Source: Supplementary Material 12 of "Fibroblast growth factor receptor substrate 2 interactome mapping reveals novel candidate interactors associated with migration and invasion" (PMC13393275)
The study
FRS2 links activated fibroblast growth factor receptors to signalling inside the cell. The authors study where FRS2 sits in medulloblastoma tumour cells, which proteins it associates with, and how its level relates to cell movement and invasion.

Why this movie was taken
It is part of the basic description of FRS2 distribution in living cells. Human UW228 medulloblastoma cells stably overexpress FRS2 fused to mNeonGreen (shown in grey) and the nuclear marker mCherry-Nuc (red). They were kept in complete medium; no drug or added growth factor is mentioned. The methods give a collagen IV-coated surface, a figure legend collagen I. Widefield microscope, 40x objective, one image every 3 min; the printed clock runs from 0 to 333 min. Single panel, scale bar 25 µm. The file has no individual caption, so which figure panel it matches is not stated.

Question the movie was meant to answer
Where in the cell is FRS2 found, and does its distribution change over time as the cells move?

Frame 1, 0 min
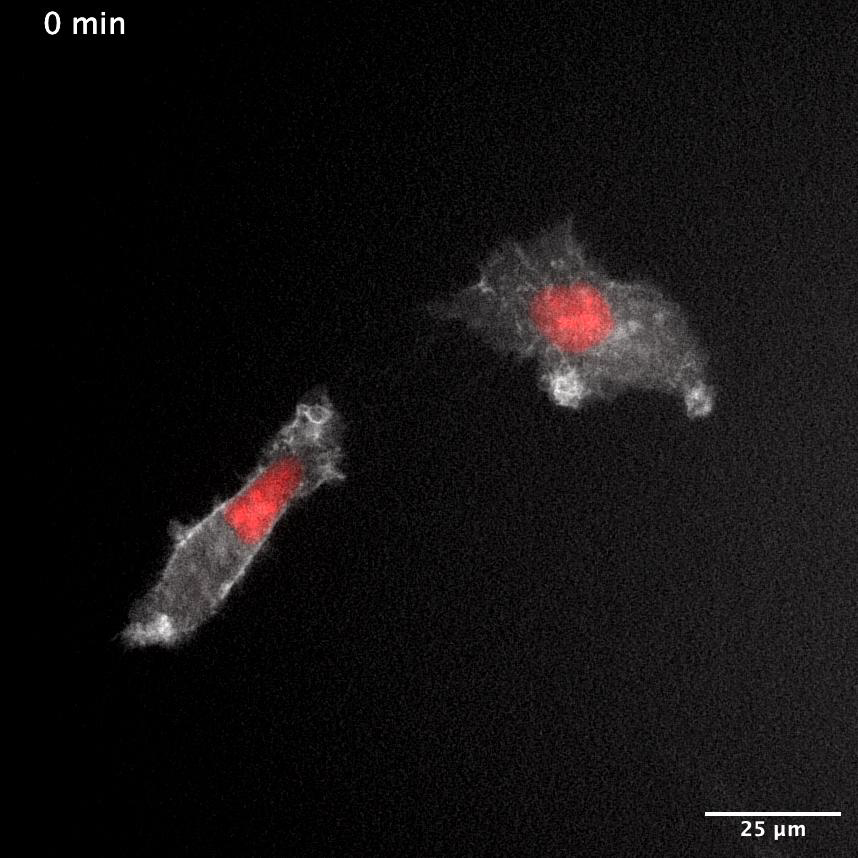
FRS2 is the adaptor that couples FGF receptors to the cell interior. From other work, an N-terminal myristoyl group holds it at membranes and its PTB domain binds the receptor. Once the receptor phosphorylates it, FRS2 recruits GRB2 and SHP2, feeding the MAPK and PI3K pathways that promote growth and movement. This movie asks where FRS2-mNeonGreen sits while medulloblastoma cells crawl on collagen, with no FGF reported as added. It reports location, not phosphorylation, and the protein is overexpressed.

Two separate cells are adherent and already shaped as migrating cells might be. One is a spindle nearly 60 µm long with a stretched nucleus; the other is spread broadly around a rounder nucleus. In both, FRS2 marks the cell surface: it lines the spindle's flanks and fine protrusions, and concentrates at both its tips and in two compact knobs on the spread cell. These knobs are probably folded, ruffling or retracting membrane, and in widefield such stacked membrane looks brighter even without real enrichment. Ring-like outlines at the spindle's upper tip could be ruffles closing into macropinosomes, or blebs. Small spots near the spread cell's nucleus suggest an additional vesicle pool. The direction of travel cannot yet be judged.

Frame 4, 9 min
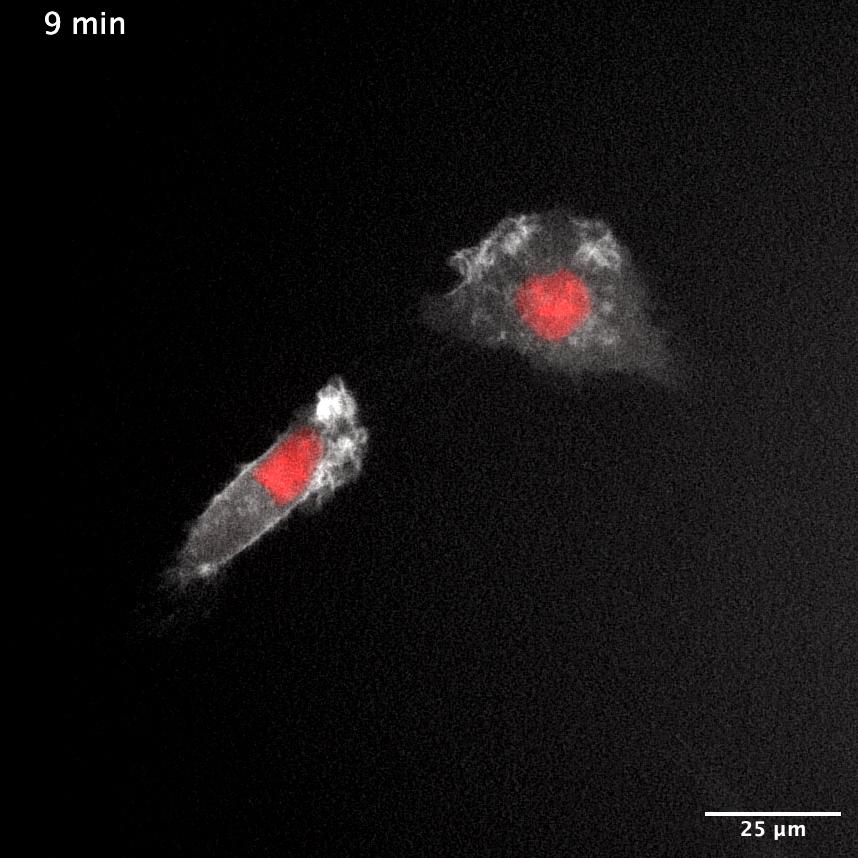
The spindle cell is polarised and crawling toward its ruffled end, so its direction of travel is now clear. Its opposite end is the rear: it pulls in by about 15 µm, leaving faint fibres where membrane probably still clings to collagen, while the front gains only a few µm. The cell therefore shortens to about 45 µm, and its nucleus moves forward roughly 8 µm and becomes stubbier, probably as actomyosin contraction releases stretch. FRS2-rich membrane piles up in front of the nucleus as changing folds, while the rear cluster compacts and then fades.

The spread cell switches its ruffling side. Both FRS2-rich knobs are largely gone within 3–6 min, as folds rise along the opposite margin and break into two patches, so the knobs were short-lived membrane activity. Its nucleus shifts about 4 µm toward the new ruffles. FRS2 thus follows active membrane, plausibly where Rac-driven actin pushes, but flat lamella stays dim, so membrane folding could explain much of the brightness.

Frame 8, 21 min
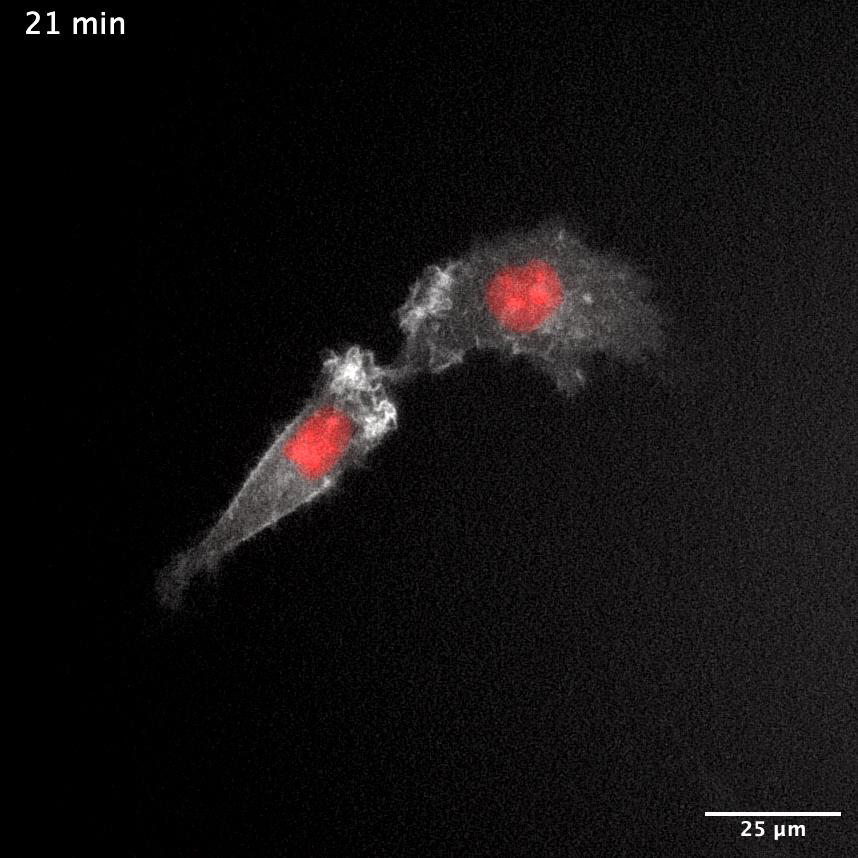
The two cells converge and appear to touch by 21 min, through a narrow, dim bridge between the spindle cell's ruffled front and a protrusion of the spread cell. A very faint thread seemed to span this gap earlier, so a thin process may have preceded the broader bridge. FRS2 does not build up there, although the spindle's ruffles now flank it in two clusters. Whether they adhere or merely overlap is unresolved.

The spread cell has turned toward its neighbour: its ruffles run along the outer margin, form ring-like folds at 15 min, then remain mainly on the facing side by 18 min, and its nucleus follows by about 5–6 µm. Chance or attraction could explain this. FRS2 again moves with ruffling membrane, while a persistent spot behind the nucleus fits a vesicle.

The spindle's nucleus advances about 7 µm, but its rear thins into a tail and then flares outward after 18 min. The cell therefore re-lengthens to nearly 60 µm: rear retraction was only a pulse, probably now limited by adhesion.

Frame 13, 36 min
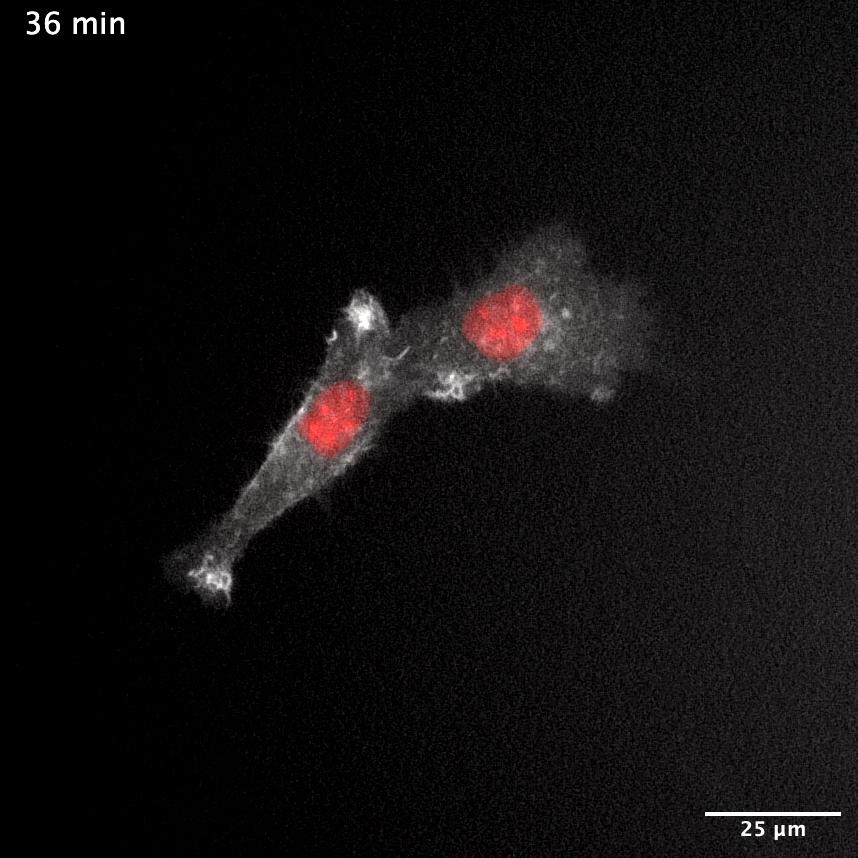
The two cells are consolidating their contact, and ruffling withdraws from the touching membranes. The narrow bridge widens into a broad, dim join while the nuclei close from about 46 to 36 µm apart, so neither cell has backed away. FRS2 does not collect along the join. In the spindle cell, FRS2-rich folds persist at the free edges beside it; one side fades by 36 min. The spread cell's facing ruffles fade after 24 min, and folds sweep its concave margin, shrink to a knob, then remain mainly beside the contact.

This resembles contact inhibition of locomotion, in which cell contact locally suppresses Rac-driven protrusion. Overlapping lamellae remain possible, as cell boundaries are unclear.

The spindle's rear narrows by 27 min, then spreads again and raises FRS2-rich ruffles at 33–36 min. That end, earlier read as a retracting rear, may be becoming a second front. Its nucleus still moves about 5 µm toward the neighbour, so polarity has not reversed; the cell is stretched to roughly 60 µm.

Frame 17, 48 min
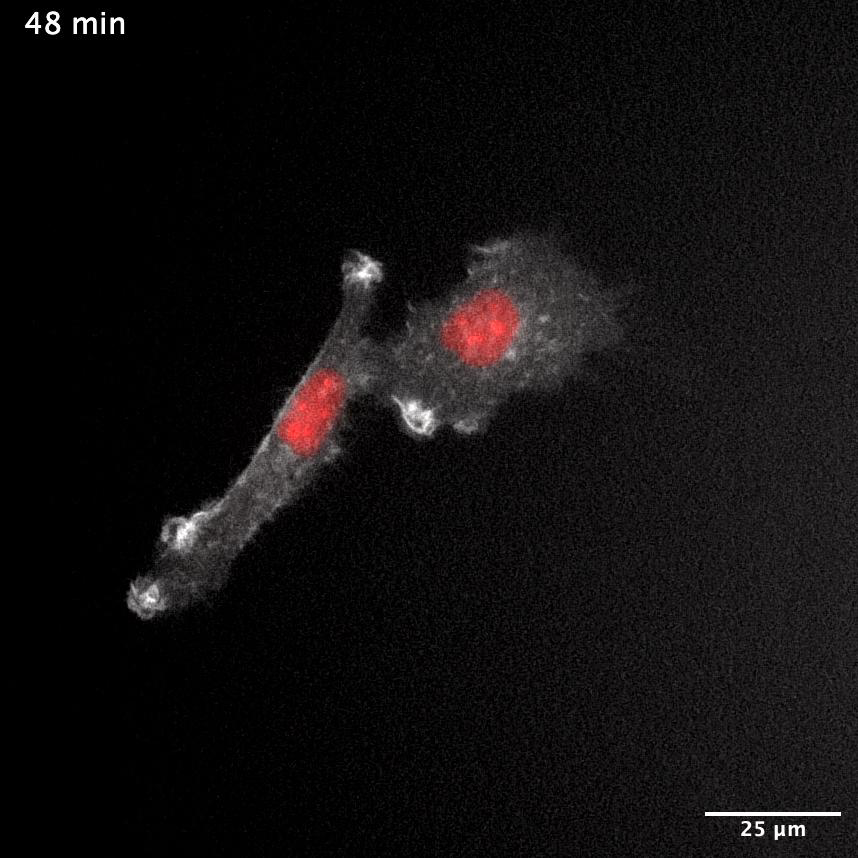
The spindle cell is repolarising. The end once read as its rear is now a true second front, which supports the earlier suspicion. It broadens into a fan rimmed with FRS2-rich ruffles by 42 min, then pushes outward by roughly 10 µm in total, its ruffles resolving into two clusters. The original front narrows to a stalk with a small ruffling cap, so the cell stretches from about 63 to nearly 80 µm. The nucleus elongates and shifts about 4 µm, largely sideways, away from the neighbour, ending its advance. Competing Rac-driven fronts probably pull on it.

The spread cell follows: its nucleus moves a similar distance toward the spindle while its far margin retracts. Nuclear spacing therefore barely changes, which could mean mechanical coupling or pursuit. Its FRS2-rich ruffles form a band beside the contact by 45 min, then collapse to a knob.

The join narrows and stays dim, so the earlier "consolidation" was not lasting. Contact-induced repolarisation is plausible, but the far end began spreading before contact was clear-cut.

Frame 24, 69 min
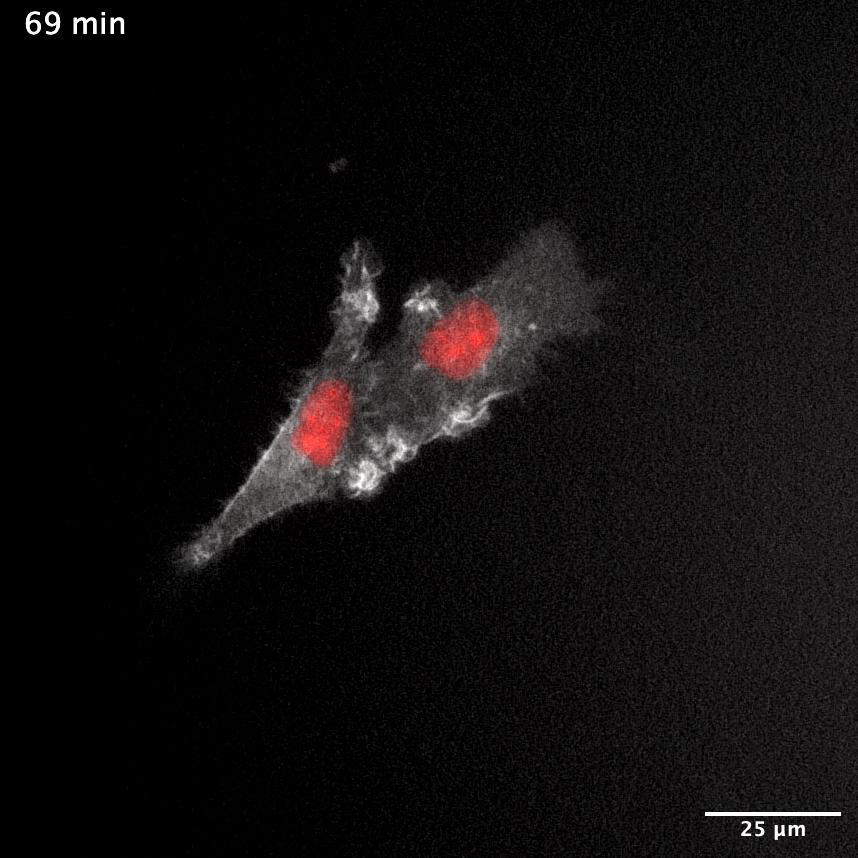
The spindle cell abandons its second front and puts its protrusion into the flank facing its neighbour, so the "true second front" was only transient. Its distal fan still ruffles at 54 min. By 60 min it has tapered into a tail while a large FRS2-rich fold erupts beside the nucleus; the tail tip then draws in by over 10 µm in total. Competition for a limited pool of Rac activity or actin could explain this rapid switch.

The spread cell first ruffles at its far margin, then at its facing edge. The two cells' folds meet by 63 min, and the join broadens as the nuclei close from 35 to 30 µm apart. This weakens simple contact inhibition, although the join's interior stays dim and FRS2-rich ruffles border its free edge. Adhesion and overlap remain possible.

The spindle's original front loses its ruffles by 63 min but regrows them by 69 min. FRS2 therefore relocates with each new ruffle within minutes, although folding may still account for much of its brightness.

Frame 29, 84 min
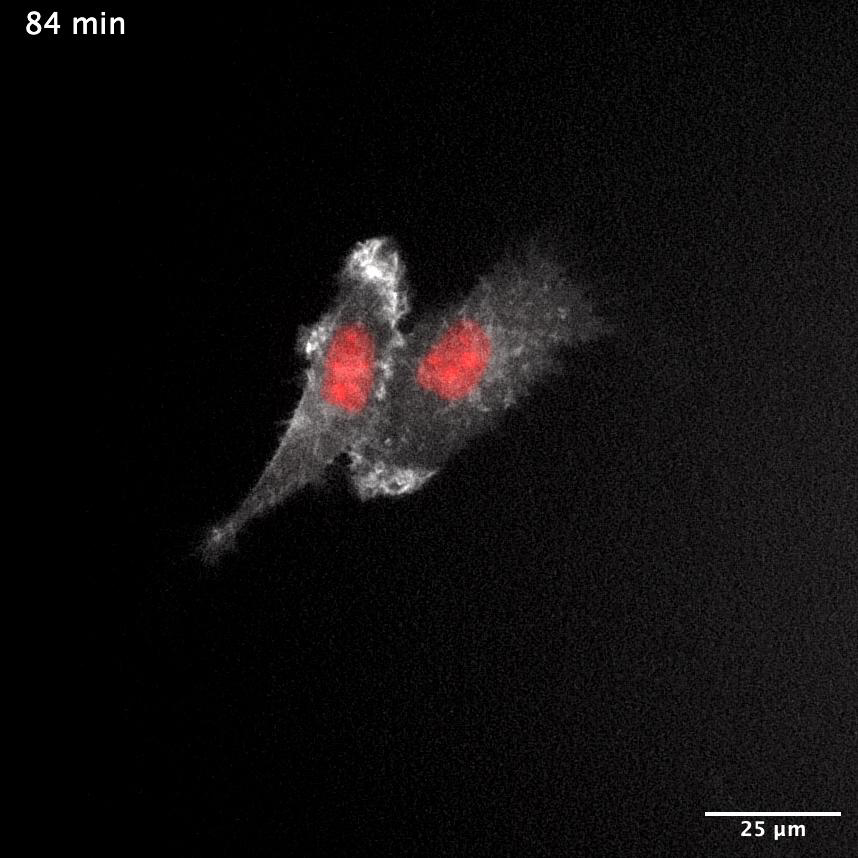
The spindle cell recommits to its original front, so the flank protrusion facing its neighbour was another short-lived competitor. That flank's fold shrinks to a knob and is gone at 78 min; ruffles flash there once more at 81 min, then give way to the spread cell's ruffles at the shared corner. A smaller ruffle also rises beside the nucleus on the flank away from the neighbour from 78 min and is already shrinking by 84 min. Meanwhile the original tip broadens from a narrow stalk into a thick, FRS2-rich cap with ring-like folds. The nucleus advances about 11 µm toward the cap and the tail tip draws in about 5 µm, yet the cap itself gains little ground. The cell body is therefore catching up with its front, probably pulled and squeezed by actomyosin.

The nuclei close from 30 to about 20 µm apart. From 81 min, broken FRS2-bright patches line the spindle's neighbour-facing side, the first clear signal within the formerly dim join. These could be ruffles overlapping the neighbour, two apposed membranes, or FRS2 gathering at contacts.

The spread cell's free-edge ruffles condense toward the contact by 84 min. More spots around its nucleus suggest vesicles, though a focus change could reveal them.

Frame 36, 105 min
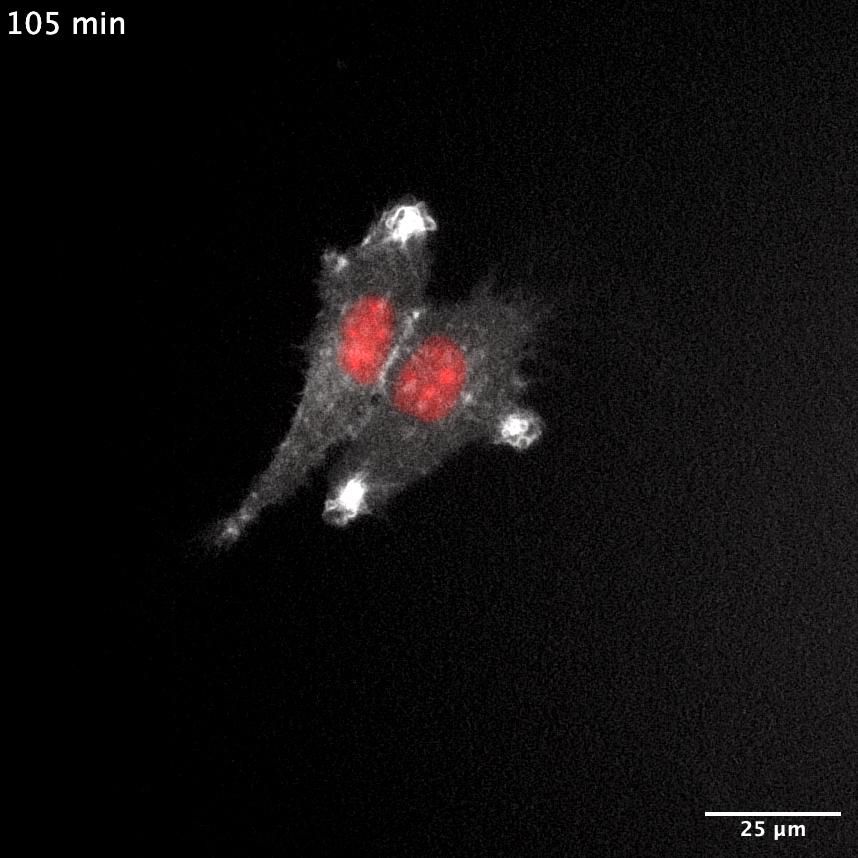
The two cells settle into a stable side-by-side contact and protrude mainly from free edges. FRS2's broken patches between them join by 87–93 min into a thin, nearly straight line about 21–24 µm long. The nuclei close from roughly 20 to 14 µm apart, while from 102 min the end of the line toward the spindle's tail fades, leaving about 16 µm clearly marked at 105 min. A lasting straight line fits two apposed membranes, perhaps cadherin-linked, better than overlapping ruffles; its partial fading shows that the contact is still being remodelled, or that its tail-side end tilts out of the edge-on view. Two membranes seen edge-on could double the signal without FRS2 recruitment.

The spindle cell now truly advances: its FRS2-rich cap gains about 7 µm, its nucleus about 6 µm, and its tail draws in only about 3 µm. A side ruffle at 102 min shrinks within 3 min.

The spread cell withdraws its far margin by about 12 µm, leaving fine fibres. Its ruffles flatten along the free margin by 99 min, then gather into FRS2-bright knobs at both corners, leaving the edge between dim. Ruffling confined to free edges partly revives contact inhibition, locally, without the cells separating.

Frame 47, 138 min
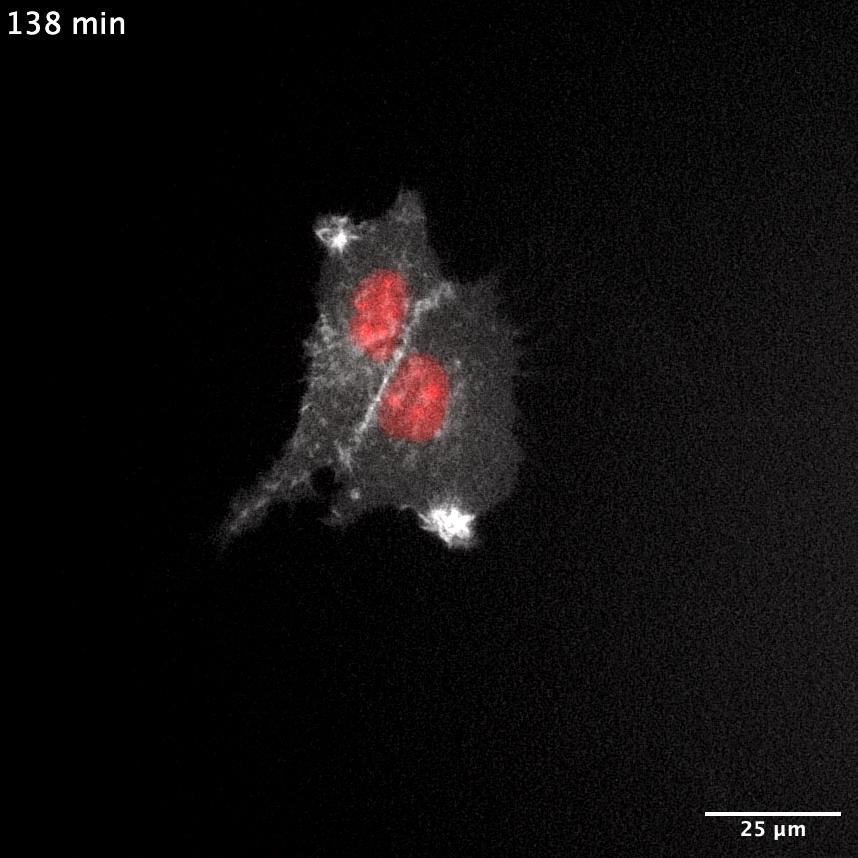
The two cells zip their contact together. The FRS2 line lengthens from about 16 µm to roughly 35 µm by 123 min and holds that length, thin and mostly straight, which strengthens the case for a true junction of two apposed membranes over overlapping ruffles. It extends at both ends; at one, an FRS2-bright ruffle sits from 108 to 123 min and is gone by 126 min, so protrusion there may have pushed membranes together before adhesion took over. Doubled membrane could still explain the signal.

The nuclei slide about 5 µm each in opposite directions along this line, their spacing rising slightly to about 17 µm. The cells probably pull toward opposite free ends while staying attached.

The spindle cell spreads its ruffles from its front along the flank away from the neighbour by 126 min. Tip and flank then both ruffle until 135 min, and at 138 min only a compact flank knob remains; front and tail barely advance, so its earlier progress has stalled. The spread cell pushes its formerly dim free margin out by about 8 µm, and one FRS2-rich knob outlasts the other. FRS2 thus shows two behaviours: minutes-long at ruffles, lasting at the contact.

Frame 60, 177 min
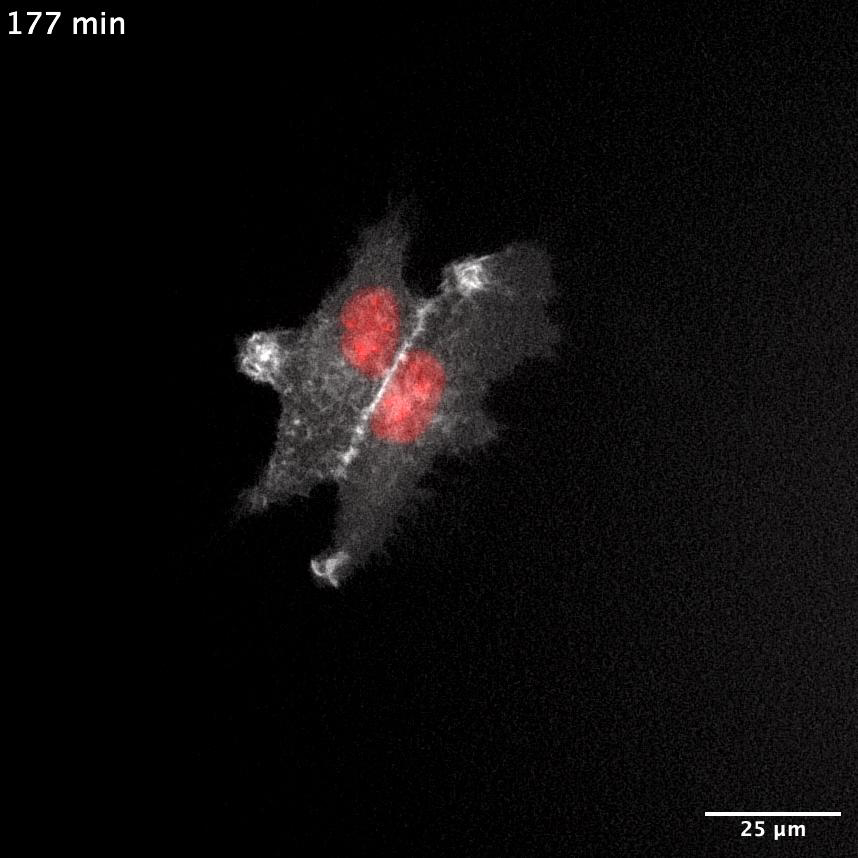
The junction now holds while both cells change where they protrude. The FRS2 line stays near 35 µm, so zipping has stopped, and it becomes brighter and more beaded. That could be clustered adhesions, small membrane folds or FRS2 gathering there.

The spindle cell gives up its original front. An FRS2-rich cap pushes its tip out by about 7 µm until 156 min, then vanishes by 165 min, and the bare tip falls back. As the cap shrinks, a ruffle rises on the flank opposite the neighbour and grows into a ring-folded knob on a roughly 12 µm protrusion. The tail shortens, suggesting a switch of the dominant Rac site, directed away from the contact.

The spread cell elongates along the junction from about 50 to 70 µm. Its knob spreads along one end by 156 min, then condenses at the contact-side corner; a lobe with its own ruffles grows at the other end, while the outer margin draws in. The nuclei stay about 17–18 µm apart until 168 min, then close to about 14 µm as the spindle's nucleus slides back from its abandoned front. These opposing efforts reshape the pair without separating it.

